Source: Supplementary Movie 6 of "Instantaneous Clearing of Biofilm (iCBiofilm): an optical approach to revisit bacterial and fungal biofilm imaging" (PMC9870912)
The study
The authors soak bacterial and fungal biofilms in media that match their refractive index, so that light scatters less and deeper layers can be imaged, and adapt this to living biofilms.

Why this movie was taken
It is part of the live imaging of biofilm development in different bacteria. Staphylococcus aureus MR23, a methicillin-resistant clinical isolate, is stained with MitoTracker Deep Red, a dye whose uptake depends on membrane potential. Living S. aureus was imaged on a Leica THUNDER DMi8 microscope; the paper selects iodixanol as the clearing agent for such live imaging. After a title card, a single 3D view is shown. Colour codes height, not cell type or viability: red is 0 µm, through yellow, green and cyan to blue at about 80 µm. The box is about 200 × 200 µm wide and 80 µm high, with axes in µm. A clock (h:min:s) is at lower right and reads about 23:30 at the end; the frame interval is not given here.

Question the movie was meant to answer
How does the distribution of cells in an S. aureus MR23 biofilm change over time, across the surface and in height?

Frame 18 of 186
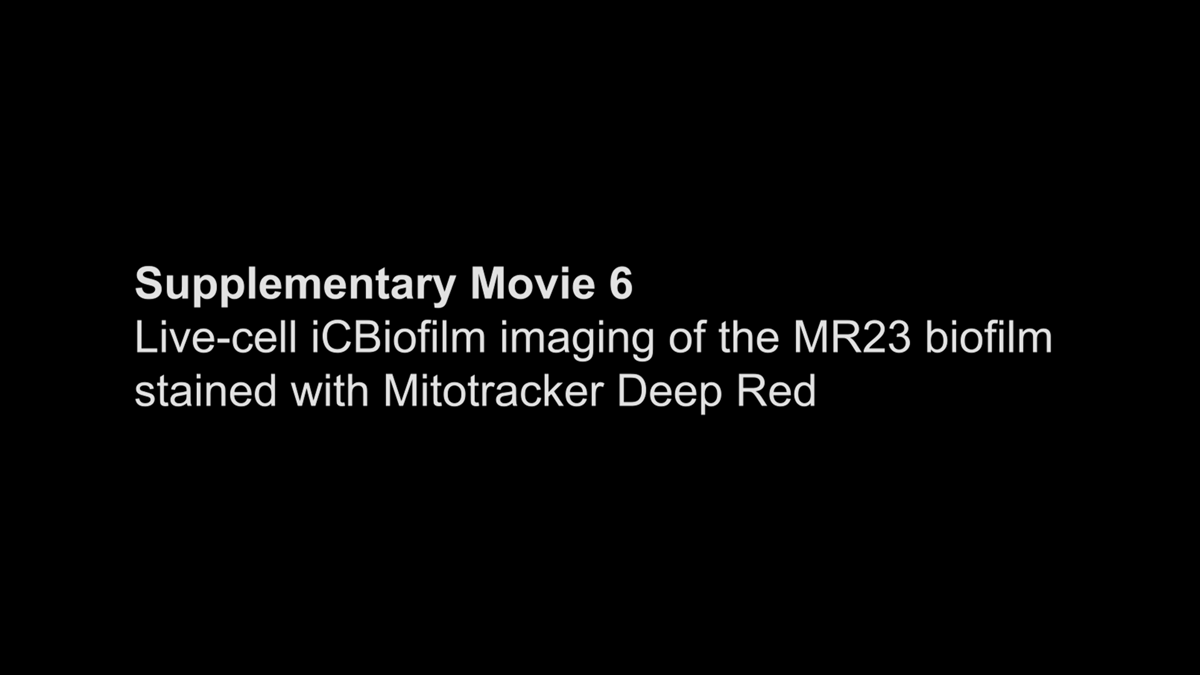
Staphylococcus aureus MR23, a methicillin-resistant clinical isolate, is the organism here: a non-motile coccus about 1 µm across that cannot swim to a surface or crawl along it. From other work, S. aureus cells settle and attach through wall-anchored adhesins and autolysins, then divide in successive perpendicular planes, and their daughters stay clustered in a matrix. In MR23 that matrix is mainly protein: its biofilm yields to proteinase K but resists DNase I and the PIA-degrading dispersin B, and it is rich in the secreted adhesin Eap [PMC5797107]. Such a biofilm gains height mainly by division and cell-to-cell adhesion, and can lose cells when agr-regulated proteases, phenol-soluble modulins or flow loosen the matrix.

MitoTracker Deep Red is a lipophilic cation drawn into cells by their inside-negative membrane potential, so uptake should favour energised bacteria, though dye supply and penetration also affect it. In halophilic microbes the MitoTracker dyes then probably anchor to protein thiols and pass to daughter cells [PMC5803262], so signal may record past uptake as well as present potential. Iodixanol should match the refractive index of the biofilm, letting deep cells be seen while they live. The experiment asks whether the population spreads over the surface, builds upward, or redistributes over many hours.

Only the title card is shown so far, naming strain and dye; no bacteria are visible, so the starting density, coverage and thickness of the biofilm remain unknown.

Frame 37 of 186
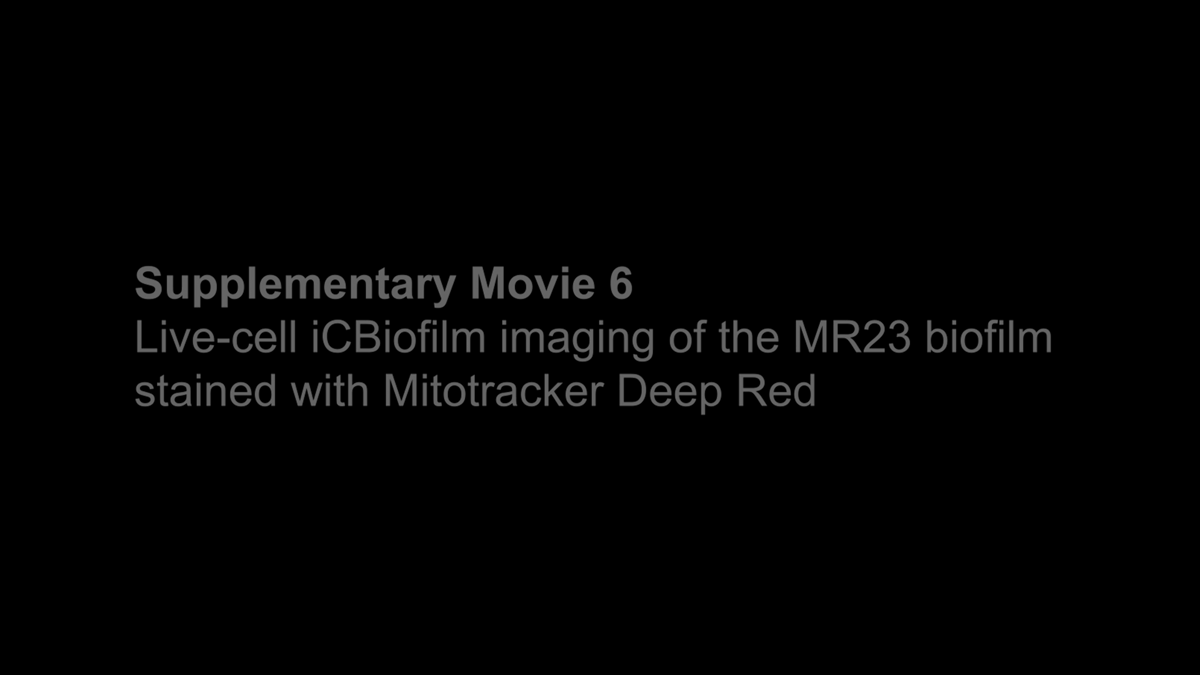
The MR23 biofilm has still not come into view: only the title card is present, and its fading is an edit, so it says nothing about dye loss, membrane potential or cell death. The cells' starting coverage and height therefore remain unknown.

When the bacteria appear, the first volume will matter because non-motile cocci can change their distribution in only a few ways. Division of attached cells should thicken or widen existing clusters close to where they already sit. Settling of drifting cells or aggregates could instead seed bare surface away from them, and detachment would remove material, perhaps abruptly. Signal could also rise without any new cells if MitoTracker Deep Red were still accumulating in bacteria already there, so a gain in height or newly occupied ground would be stronger evidence of growth or arrival than brightness alone.

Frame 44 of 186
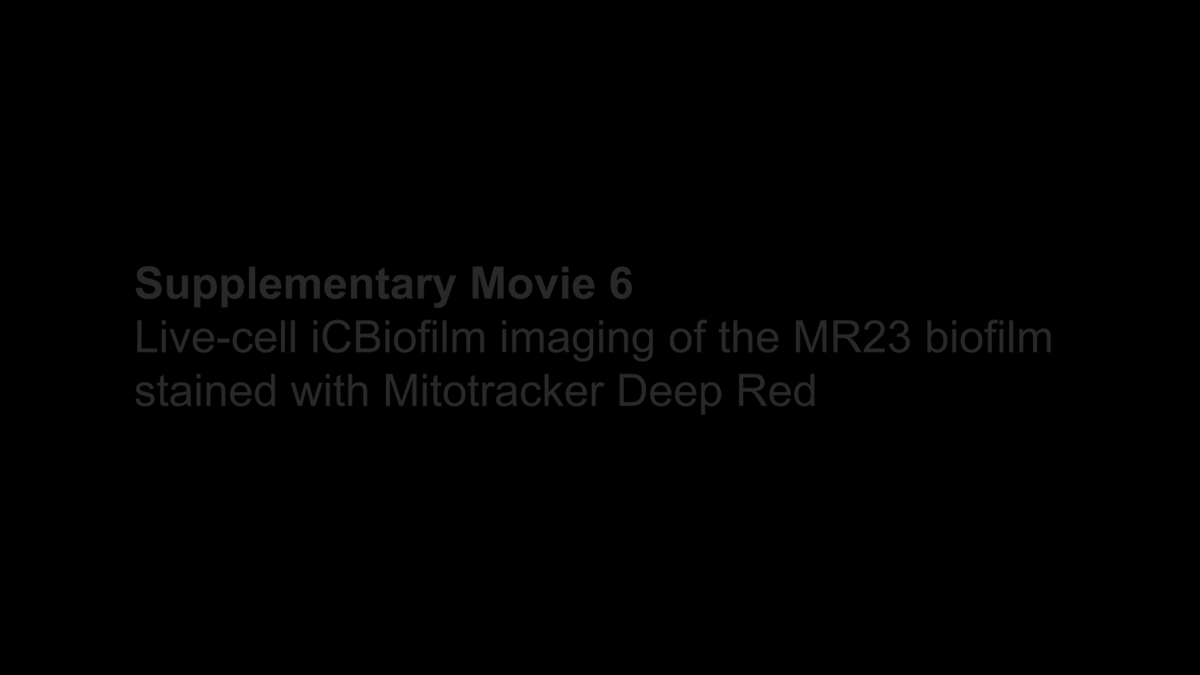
The MR23 biofilm is still out of view behind the fading title card, so this interval adds nothing about the bacteria: no growth, attachment, loss of cells or change in membrane potential can be read from it.

One point bears on the first volume when it appears. Because the dye favours energised cells, an empty region may be bare surface, but it could also hold matrix, dead cells or cocci with a weak membrane potential. In other S. aureus biofilms, cells deep in the mass often run short of oxygen and slow their metabolism, and a lower potential there would probably reduce dye uptake. The stained volume should therefore be taken as the distribution of cells that took up dye, which may be less than the whole biofilm.

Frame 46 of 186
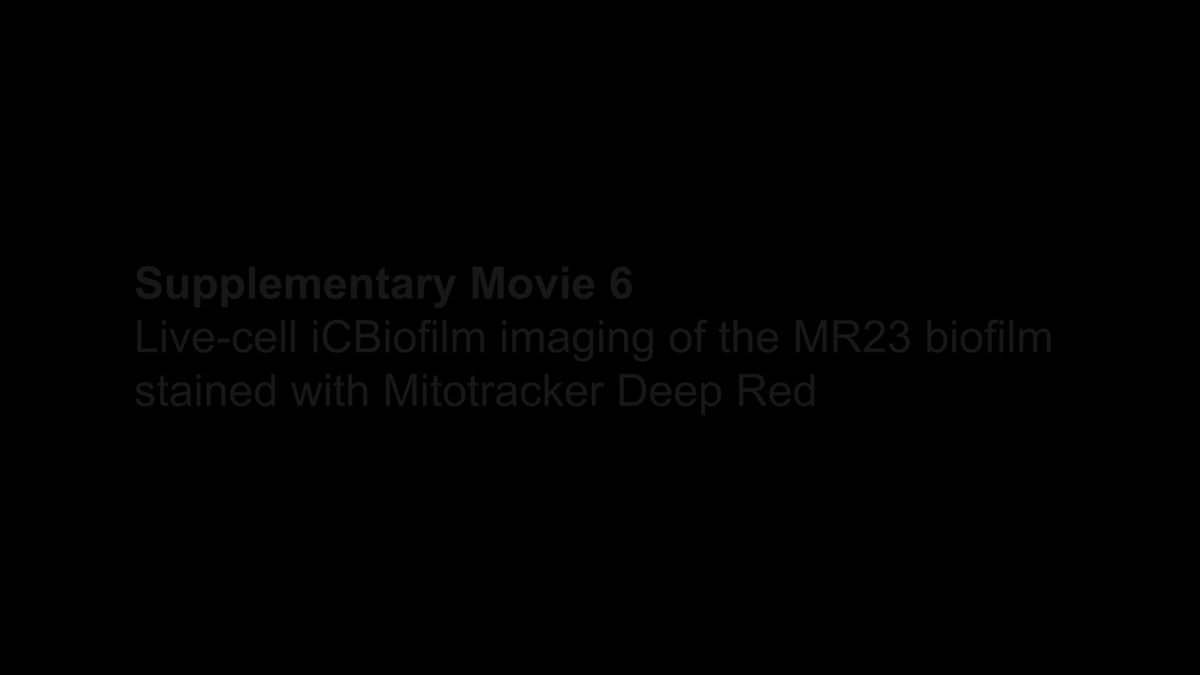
The MR23 biofilm is still not in view; only the last of the title card is fading, so the bacteria cannot be said to have grown, attached, dispersed or changed membrane potential over this interval. The starting coverage and height remain unknown, and the questions set out earlier stay open until the first volume with its clock appears.

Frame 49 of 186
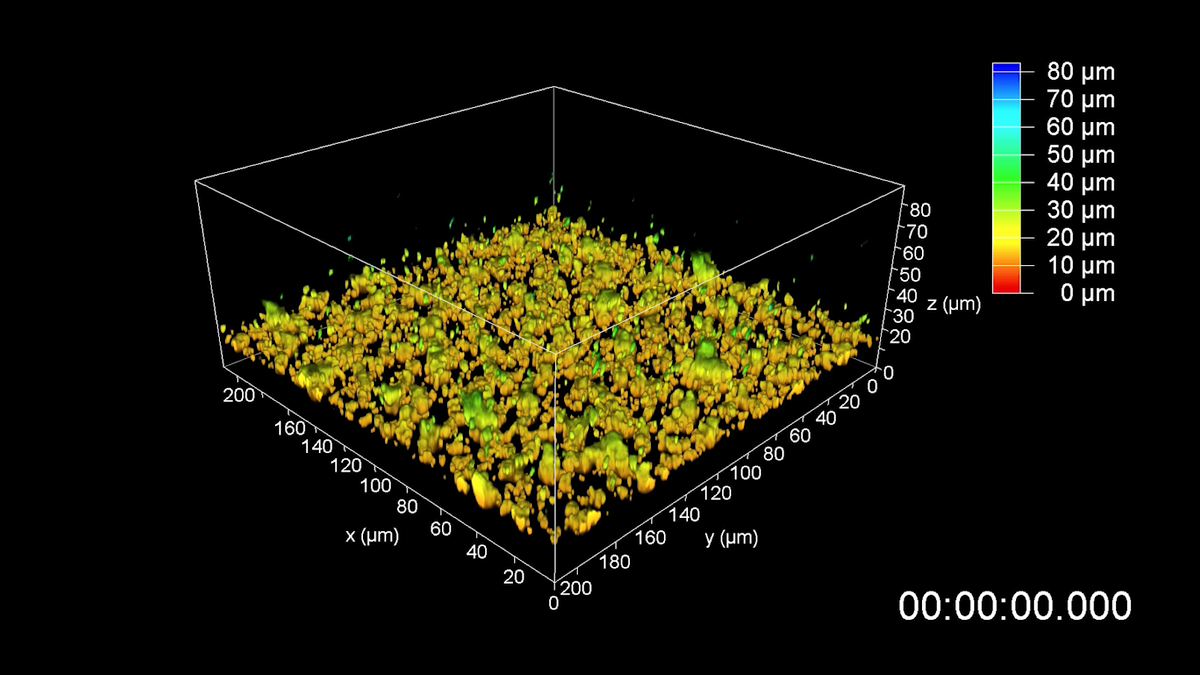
At clock zero, MR23 already covers most of the surface as a patchy community of small clusters, with narrow dye-free gaps between them. Most of the stained bacteria lie at about 10–20 µm on the height scale, while scattered larger clumps a few tens of micrometres wide rise to roughly 30–40 µm. The lowest cells sit above the scale's zero, so the attachment surface is probably near 10 µm and the layer is thinner than its raw height suggests; axial blur also stretches small clusters vertically.

Dense seeding by single cells and small groups, followed by division with daughters held together, would give this pattern. The larger clumps could be faster-growing colonies or aggregates that settled whole, and one volume cannot separate these. A few small bodies lie above the layer, probably drifting or loosely attached cocci that could still settle. MitoTracker Deep Red labelling suggests that many of the bacteria are energised.

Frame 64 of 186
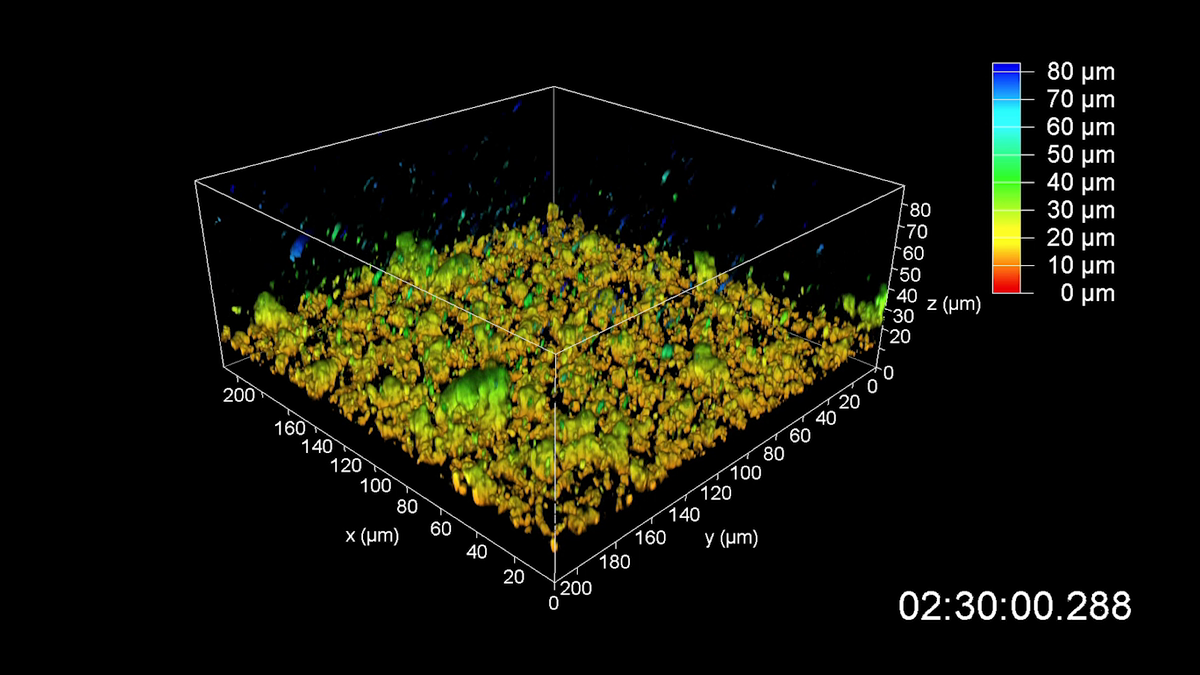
Over two and a half hours the MR23 biofilm consolidates across the surface while capturing material from the liquid. Attached clusters keep their places, and many broaden and merge until dye-free gaps shrink from roughly 13% to 9% of the view, as expected if daughters stay stuck together after division. Most stained cells still lie low. The whole layer, base included, reads 2–3 µm higher by 0:40 and returns by 2:30, which is focus drift and not growth.

Height is gained locally and in steps. The large clump near the front doubles its upper part between 0:50 and 1:00, far too fast for division, so it probably caught an aggregate; slower widening after 1:40 could include growth. A neighbouring mass at 1:10 is gone ten minutes later, so contact does not guarantee attachment. Between 1:50 and 2:00 a mass tens of micrometres across, reaching about 65 µm, appears near the right corner and another at the left rear. By 2:10 only a smaller, lower part remains at the right corner, while the left-rear clump stays.

Small suspended bodies come in two waves, about 0:20–1:20 and again from 2:00, the second reaching 60–80 µm. Because these cocci cannot swim, shed daughters or material carried by fluid are likely sources. Exchange with the liquid is therefore reshaping this biofilm alongside probable growth.

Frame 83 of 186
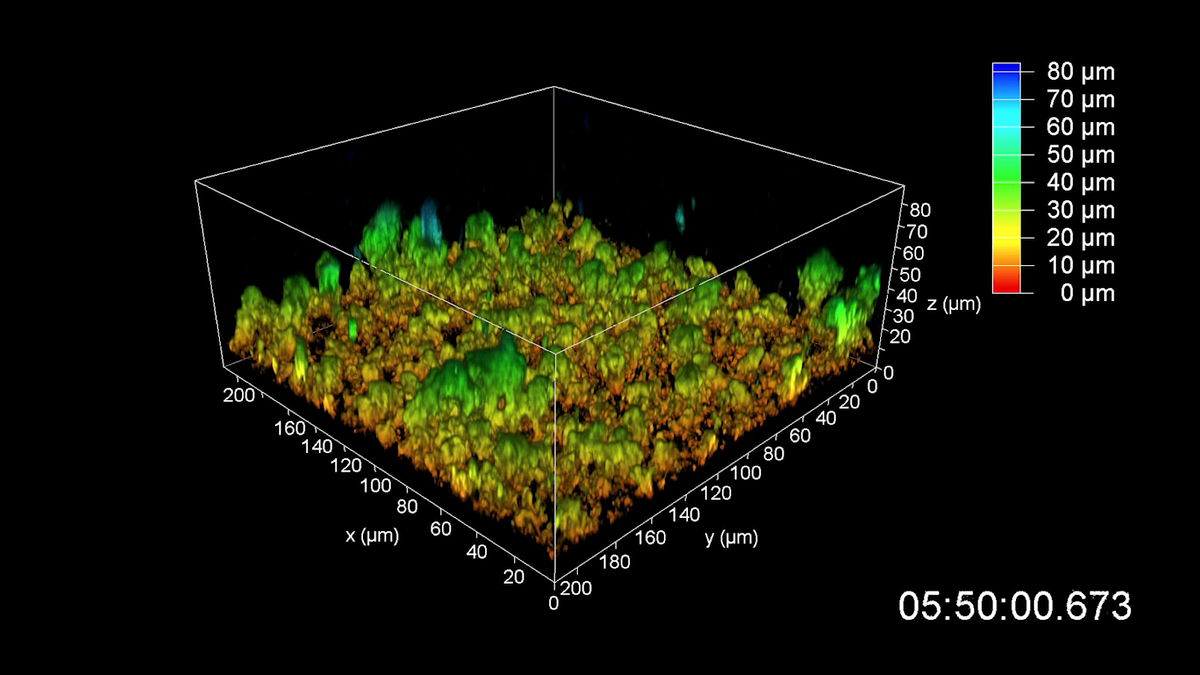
MR23 has shifted from filling in across the surface to building upward, and unevenly. Between 2:30 and 5:50, many clusters swell in place into rounded mounds at about 20–30 µm. The large front clump roughly doubles its upper area and its crest reaches about 45 µm. This gradual, rooted gain fits division with daughters held together. Greater dye uptake cannot explain it, because the layer and the mounds both dim slightly as they enlarge; dye shared among more cells, or bleaching, would do this.

The base of the layer reads about 3 µm lower than at 2:30, most simply focus drift, so mounds have gained a little more height than the scale shows. Between the mounds, dye-free gaps continue to close, from about 9% to 3–4% of the view. In other S. aureus strains under flow, an early nuclease-driven loss of cells reduces coverage before microcolonies form [PMC6960292]; no such drop is seen here.

Small suspended bodies largely clear by 2:50, but larger aggregates follow, abundant at 3:00 and from about 3:50 to 5:00. Most are gone in the next volume. A few settle: a mass new near the right edge at 3:20 leaves a smaller remnant that persists, and the remnant of the earlier right-corner aggregate enlarges. At the far left, peaks of about 50–60 µm appear between 5:40 and 5:50, so aggregates that are captured or only loosely attached probably contribute.

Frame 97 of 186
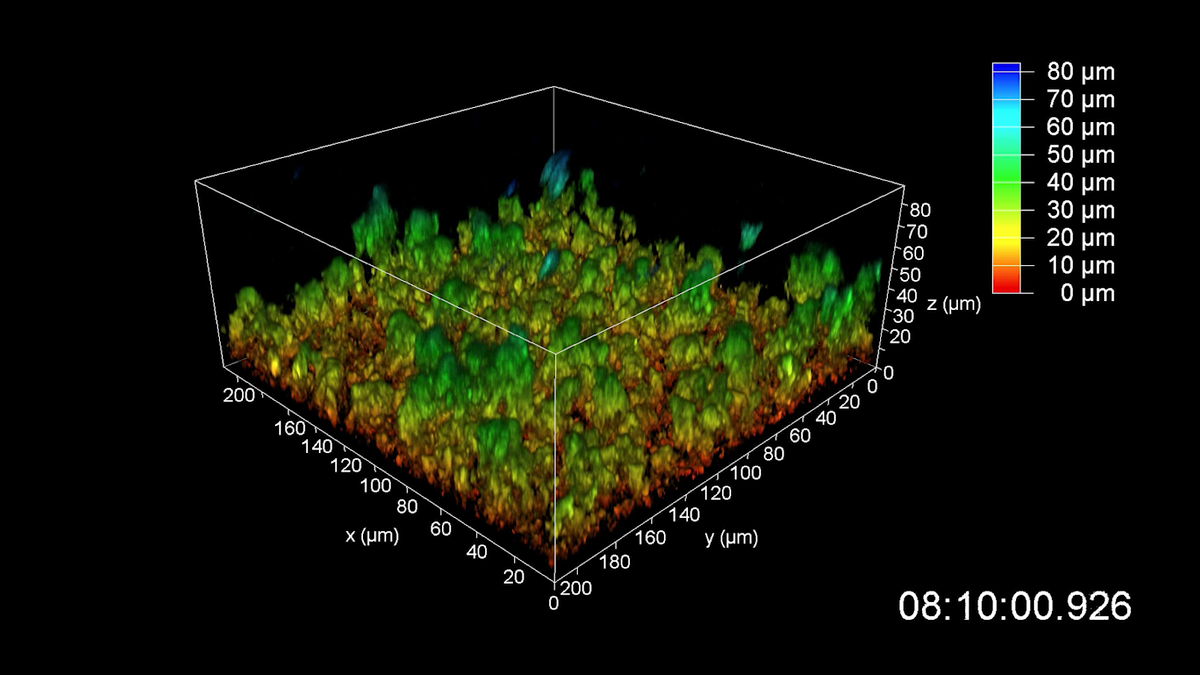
MR23 keeps building upward, with rooted mounds growing slowly and whole aggregates arriving suddenly. Across the field, mounds broaden and more reach about 30–40 µm, while the remaining gaps close to about 1% of the view, consistent with division of cohesive cells. The large front clump stays anchored and becomes broader and more lobed.

Faster changes point to transport. At the far left, one tall body has gone by 6:00 while its neighbour stays, so adhesion succeeds only for some arrivals. A mound right of centre is new at 6:20 and persists. A second clump closer to the front is present only at 6:40; by 6:50 it has left, and smaller mounds stand roughly 30 µm away and then persist. The same aggregate may have rolled and re-adhered, though separate arrivals would look alike. Another mound appears at the front between 8:00 and 8:10. Large bodies 60–80 µm up at 7:20 soon move on.

The lowest stained cells now read about 6 µm, where they read about 12 µm at the start, as focus drift continues. Measured from this moving base, the taller mounds stand about 35 µm high, roughly twice the relief at clock zero, so the thickening is real.

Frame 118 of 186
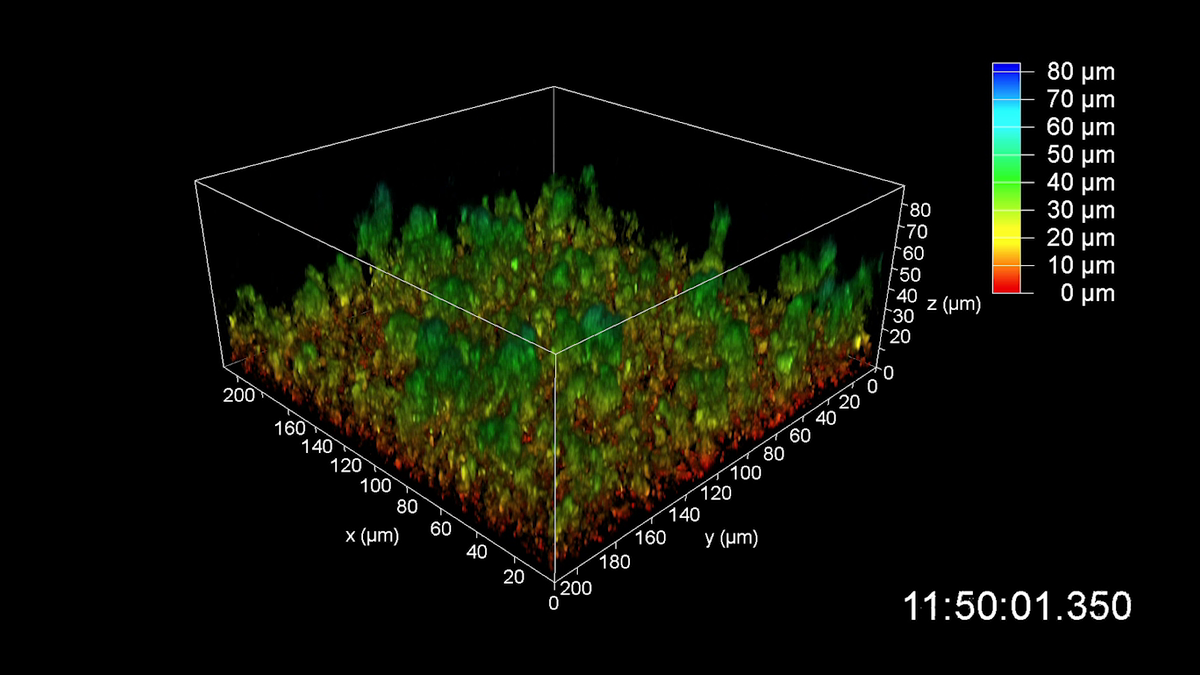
MR23's upward growth is slowing: most mounds, including the large front clump, hold their positions and heights of about 30–45 µm from 8:10 to 11:50. The base sinks only another 1–2 µm on the scale, so drift hides little extra gain. Limited nutrients or oxygen could be slowing division, or shedding could be balancing it, though neither is measured here.

New height is confined to a few sites. A mound just behind and to the right of the front clump rises between about 9:30 and 10:40 to nearly 50 µm, then persists; local growth or accretion could build it at that pace. At the back right, a narrow spire standing about 15 µm above its mound is absent at 9:20 and present at 9:30. Division cannot do this in ten minutes, so a cohesive strand was probably caught or swung upright. It stays anchored, its tip shifting slowly to the right. Large suspended bodies become rare after about 9:40, so there is less material to capture.

The stained layer also becomes dimmer and more grainy, with scattered bright specks among the mounds. This continues a decline under way since the early hours, when biomass was still increasing, so dye shared among more cells, dye depletion or bleaching may explain much of it; uneven membrane potential could add to the grain. Because the mounds keep their outlines, dimming alone does not show that cells were lost.

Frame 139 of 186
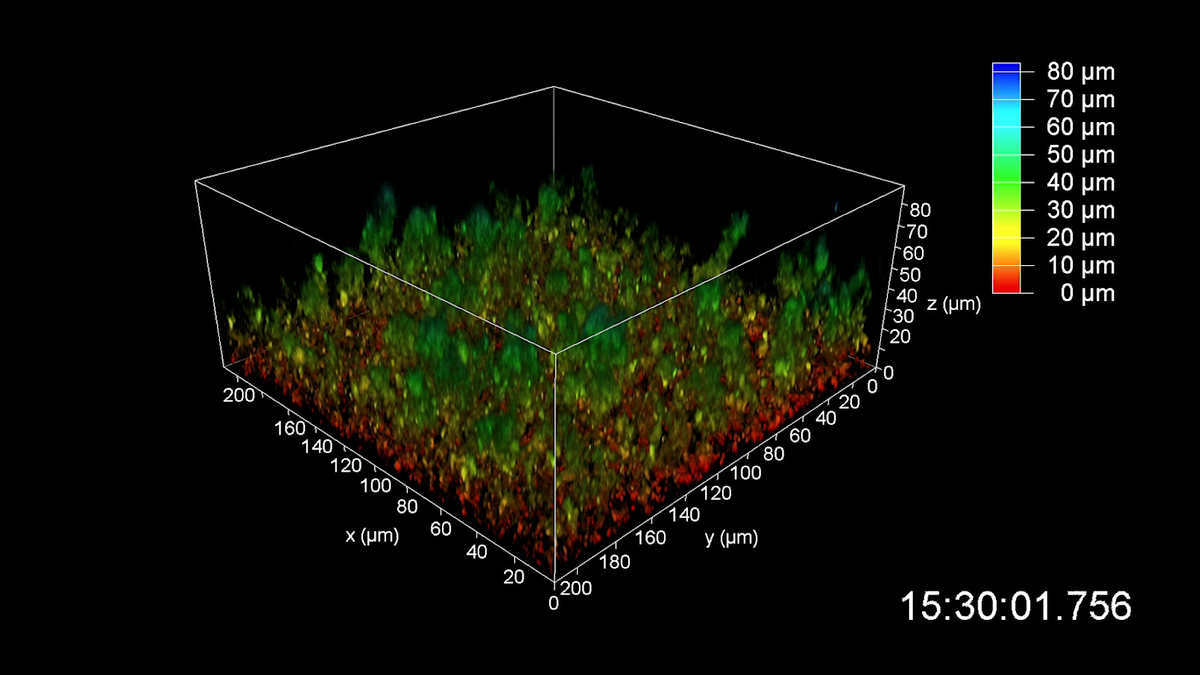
The MR23 biofilm has reached a structural plateau: from 11:50 to 15:30 the main mounds keep their places and heights, mostly about 30–45 µm, with no sustained upward growth. Division may continue inside them, but any gain must be small or offset by loss.

The back-right spire shows how cohesive this material is. It stands nearly upright at 11:50, leans progressively to almost 30° by about 13:50, its tip moving some 10 µm, and then roughly holds that tilt without breaking away. Cocci cannot bend a column actively, so fluid drag or its own weight probably deformed it while matrix and cell-to-cell adhesion kept it anchored. Small bodies still pass high above the layer, but none visibly founds a new large mound.

Between the mounds, the stained layer becomes dimmer and sparser, gaps reopen from about 2% to 4–5% of the view, and more signal from the lowest 0–10 µm shows through, especially on the right. The base now holds its level, so focus drift no longer explains this. Local cell loss or fading of the overlying cells, through dye loss, bleaching or weaker membrane potential, could expose it. The surviving mounds argue against wholesale dispersal.

